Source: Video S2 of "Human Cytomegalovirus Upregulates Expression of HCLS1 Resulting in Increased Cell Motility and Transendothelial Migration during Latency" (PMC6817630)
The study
The authors use primary human CD14+ monocytes, a site of HCMV latency, to ask whether latent infection and the actin-binding protein HCLS1 (a cortactin homolog) affect F-actin, cell movement and interaction with endothelial cells.

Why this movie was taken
It belongs to a pair comparing uninfected monocytes electroporated with a plasmid for GFP alone (this movie, the control) or for HCLS1-GFP. Live cells were imaged by Cellomics time-lapse at 24 h after electroporation. Green is GFP, marking cells that took up the plasmid; here it is not fused to another protein. Single panel, black background. Frame interval, total duration and scale are not given; the file has 28 frames but only about 4 distinct images.

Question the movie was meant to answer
How much, if at all, does a monocyte expressing GFP alone change position or shape over the recording?

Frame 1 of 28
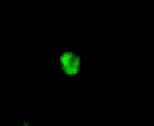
A primary CD14+ monocyte has taken up the plasmid and, a day after electroporation, is making enough GFP to fill its body with signal, so its transcription and translation have worked since the pulse. In other work, classical CD14+ monocytes leave the blood readily, whereas long-term patrolling belongs mainly to the CD14-low, CD16+ subset (PMC5742122); either way they crawl, with Arp2/3-driven branched actin pushing the front outward, integrins gripping the substrate and myosin II pulling up the rear. HCLS1, the haematopoietic relative of cortactin, binds F-actin and Arp2/3 and is known to stabilise actin branches (PMC4344232). The experiment asks whether extra HCLS1 changes this behaviour, and this cell, presumably carrying GFP alone, should give the baseline, including any effect of electroporation. Actin itself is unlabelled, so its activity can only be inferred from the cell's outline.

At the start the cell is compact and slightly elongated (about 1.3 times as long as wide), narrower at one end, with no lamellipodium or trailing uropod resolved, so it is not clearly polarised for crawling; the background is cut to black, so thin, dim protrusions could be missed. GFP is brightest along one flank, probably where the cytoplasm is thicker, and weaker in an off-centre patch. Free GFP is small enough to enter the nucleus, so that patch may be a vacuole or thinner region, although nuclear exclusion, as a GFP fusion might show, cannot be ruled out. A second, much weaker fluorescent body sits at the margin of the field, perhaps another expressing cell or a fragment.

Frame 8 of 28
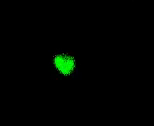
The monocyte has shifted by only about a quarter of its own diameter, toward the flank where GFP was brightest, and has become slightly shorter, slightly broader and wedge-shaped while covering the same area. The end that was already narrower now forms the tip of the wedge and the other end has broadened, which probably reflects cortical remodelling: actomyosin contracting one part of the cortex while actin assembly or pressure lets another bulge. The taper lies across the direction of displacement rather than behind it, and no lamellipodium is resolved, so the cell still does not look like a polarised crawler with a trailing uropod. Weak adhesion with passive rolling, or stage drift, could also explain so small a shift: the faint body seen earlier at the field margin is no longer visible, so it cannot serve as a reference.

GFP now looks stronger and more even, its total up by about a quarter, and the dim patch is reduced to a small area near the broad edge. The cell may have thickened, turned or accumulated GFP, but near-saturated signal and a possible change in display scaling prevent a choice. The patch's change makes a fixed GFP-free compartment less certain.

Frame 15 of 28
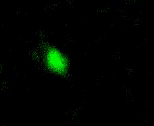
The monocyte has moved again, by about 0.4 of its width and in roughly the same direction, and has lengthened from a wedge into an oblique oval, from about 1.2 to 1.5 times as long as wide. This suggests that its cortex is still being remodelled and perhaps that the cell is starting to polarise, although its long axis lies some 30° off the direction it moved. Dim GFP now fans out from the end facing roughly the way it moved, as expected if thin cytoplasm is being pushed forward by branched actin. Free GFP tracks cytoplasmic thickness, so the bright core with a fainter margin would fit a thick cell body surrounded by a flatter, spreading edge.

The evidence for a protrusion is weak, however. The fan has two lobes, and the one beside the body has its own brightest spot, with a dimmer gap between it and the cell, so it may be a weakly fluorescent neighbour or fragment that the monocyte has come up against; only the part running continuously into the body is a plausible protrusion. Faint speckle has also appeared far from the cell where the background had been cut to black, so a change in display scaling or focus could have revealed objects and thin edges that were already there. Stage drift also remains possible for the shift, but neither drift nor blur would explain the elongation.

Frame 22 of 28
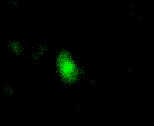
The monocyte has reversed course, moving by about 0.6 of its width almost directly back from the side where dim GFP had fanned out. A two-lobed dim patch stays behind close to where that fan was, separated from the body by a dark gap, so frame 15's suggestion of a new front is weakened: the fan was probably in large part a stationary weakly fluorescent neighbour or debris, or material the cell left behind, rather than a leading edge. Reversal without a stable front fits local, exploratory actin remodelling better than sustained polarised crawling.

The cell has kept its elongated outline, about as long as before and slightly narrower, and its long axis has turned by roughly 15°, so it did not round up to change direction. Its GFP is concentrated in a smaller core with dimmer ends and the total signal is about a fifth lower. Thinner cytoplasm around a thick centre could contribute, but the outline did not grow and flattening alone should not lower the total, so bleaching, defocus or display scaling is likely involved. A faint fringe joined to the flank facing the movement may be a small protrusion, but it is no brighter than the detached patches.

Beyond the old fan a brighter patch, at about a quarter of the monocyte's peak signal, lies where nothing was visible before; another weakly expressing cell or fragment has probably moved or come into focus there. The stationary patches, if they are the same objects as before, show that stage drift alone cannot explain the monocyte's displacement, though passive movement remains possible.

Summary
A primary monocyte expressing GFP remodelled its cortex and shifted back and forth without establishing a persistent front. Monocytes crawl by coupling branched-actin protrusion and integrin grip to myosin-driven retraction. Free GFP reports only where cytoplasm lies and how thick it is, so these activities are inferred from the outline.

At frame 1 the cell was compact, with an off-centre dim patch. By frame 8 it had moved about a quarter of its width and become a short wedge of the same area. By frame 15 it had moved about 0.4 of a width further in roughly the same direction and lengthened, with dim, two-lobed signal ahead. By frame 22 it had reversed by about 0.6 of a width, and a dim patch remained near where the fan had been, so the fan was probably at least partly a separate object. The cell was still elongated, no longer than at frame 15, with a smaller bright core and about a fifth less total signal. Exploratory protrusion and contraction fit this sequence; rolling, focus change or display scaling could contribute. Each of the four images is held for seven frames, and real time is unknown.

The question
The movie answers this partly. The GFP-expressing monocyte changes position modestly: successive steps (frames 1, 8, 15 and 22) add up to about 1.3 cell widths, but the reversal leaves it only about a quarter of a width from its start. Its shape changes more convincingly, from compact (about 1.3 times as long as wide) to wedge (1.2), then to an oval at frame 15 (1.5) that persists at frame 22 (1.6). Stage drift, blur or display gain cannot produce that elongation, although they could exaggerate the dim margins and the apparent area. The cell is therefore not static, but sustained directional crawling is not shown.

Identity limits the answer. A companion movie of the paper in the same cropped, black-background format (mmc2, unlabelled) shows a rounder cell (1.0 to 1.1 times as long as wide) whose steps total only about 0.3 of its width. Another (mmc4) shows a green cell travelling about 1.4 widths in total while its neighbours barely move. If mmc2 were the GFP-alone control, the present movie could be the HCLS1-GFP cell; the images cannot settle this. One cell, four distinct images, and no scale or timing prevent a speed or a firm comparison with HCLS1-GFP.

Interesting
1. The cell kept its elongated outline while reversing (frames 15 to 22), its long axis turning by only about 15° and lying 30 to 40° off the direction of travel. Elongation may be uncoupled from the direction of travel, as with firm adhesion or competing protrusions. Confidence is low to moderate. Imaging LifeAct and a membrane marker at short intervals, with myosin II or integrin inhibition, would test this.

2. The dim patch shrank by frame 8 and was not distinct later. It could be a vacuole that moved or collapsed, a thin region that rounded up, or, if the label is a fusion, the nucleus turning out of view. Confidence is low, because near-saturation could hide it. Confocal z-stacks with nuclear and endolysosomal dyes would distinguish these.

3. Dim patches lie where the fan had been and persist near there at frame 22, when a brighter patch also appears beyond them. They could be neighbouring weakly expressing cells, debris, or membrane left behind during retraction. Confidence is very low, since the background of frames 1 to 14 is cut to black and cannot show whether they were there earlier. Phase contrast, a membrane dye and a viability dye, with fixed exposure and fiducial beads, would identify them and measure drift.

